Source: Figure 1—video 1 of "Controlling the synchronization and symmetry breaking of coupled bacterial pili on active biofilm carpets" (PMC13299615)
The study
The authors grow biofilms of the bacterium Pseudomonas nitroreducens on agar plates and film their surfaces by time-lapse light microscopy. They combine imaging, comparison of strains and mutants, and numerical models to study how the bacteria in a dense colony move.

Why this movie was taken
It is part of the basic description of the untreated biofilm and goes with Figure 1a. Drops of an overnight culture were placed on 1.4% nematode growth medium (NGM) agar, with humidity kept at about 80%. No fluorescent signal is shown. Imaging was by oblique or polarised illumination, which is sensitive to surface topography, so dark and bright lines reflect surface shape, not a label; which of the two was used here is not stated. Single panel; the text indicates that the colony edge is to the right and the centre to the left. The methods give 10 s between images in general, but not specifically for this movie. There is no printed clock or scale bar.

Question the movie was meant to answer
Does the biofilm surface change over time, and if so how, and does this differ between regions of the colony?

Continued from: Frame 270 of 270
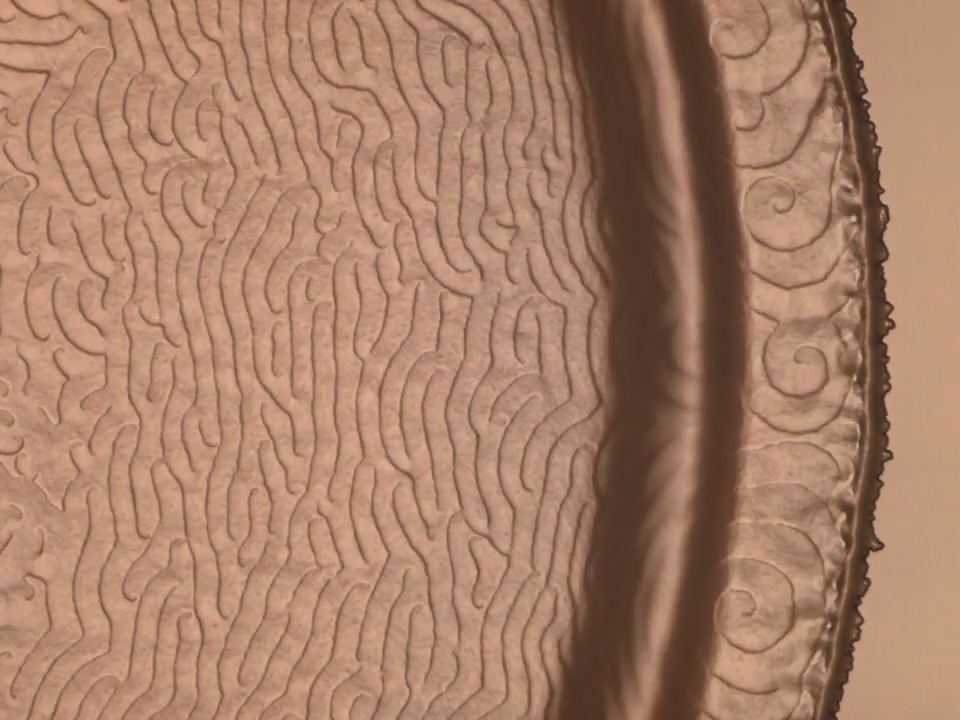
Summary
The packed *P. nitroreducens* colony behaves as an active medium: groups of cells change the surface in sequence, so waves cross it within tens of seconds. I assume 10 s per frame, about 45 minutes in all. Rotors at long-lived sites drive the waves, and several sit on the ridge or its outer edge, sending fronts inward across it and outward. Inside the ridge, fronts move toward the centre; beyond it, they spread toward the edge and along the rim to the next rotor. Colliding fronts cancel and rejoin, and their free ends rewind (frames 5–9), suggesting that cells are briefly unresponsive after each front, or are coupled oscillators.

The rhythm slows smoothly inward, from about 78 s beyond the ridge to 86 s just inside it, 90 s midway and nearly 100 s nearest the centre. Inner fronts also pack about a fifth closer together and become longer, and many inner cores creep inward. The margin advances steadily while the ridge stays in place, so the outer zone widens by roughly a tenth, dozens of times slower than the waves. The force-generating machinery, perhaps type IV pili, remains unidentified.

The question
The movie clearly answers that the surface changes and that regions differ. Frames 1–9 show travelling, reconnecting fronts. Inside the ridge they are mostly long, roughly parallel and inward-moving, becoming shorter and more irregular nearest the centre; outside it, large spirals dominate. Frames 56–270 show the same circuits repeating for over 25 cycles, each region at its own pace, so apparent rewiring is mostly a difference of phase. The slow edge advance and crowding of fronts are superimposed on this.

It does not show whether individual cells travel or what drives them. In the study's high-magnification movie of a colony centre, patches of cells shift by only about half a micrometre, which supports waves passing through cells that stay nearly in place. Absolute times rest on an unconfirmed frame interval; comparisons between regions do not.

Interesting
1. A faster rotor takes over from a slower one. The small outer rotor (about 77 s) meets the loop from the crest rotor (about 85 s) ever closer to the ridge; the loop last bulges out around frame 171, and later the rotor's coil reaches the ridge. Faster pacemakers displace slower ones in other excitable media. Sure of the event, fairly sure of the reason; slow or disrupt the core with local cooling or a laser.

2. Inner fronts crowd together while their period stays nearly constant, so the waves are slowing. The inward slowing of rhythm may explain this: fronts arrive from the faster side more often than the slower side passes them on. The measured gradient alone predicts about two-thirds to four-fifths of the crowding. In theory, phase waves likewise travel away from the fastest oscillators, as in zebrafish segmentation (PMC5497808). Fairly sure; flatten or reverse the gradient with temperature or humidity, and crowding should stop or reverse.

3. What sets the gradient is unknown. Cell age, thickness, nutrients, oxygen and moisture could all vary from rim to centre. Another colony in the study also cycles faster near its rim than at its centre. Sure of the gradient, unsure of the cause; map period against thickness and oxygen, and compare pilus and flagellar mutants with sparse labelled cells.

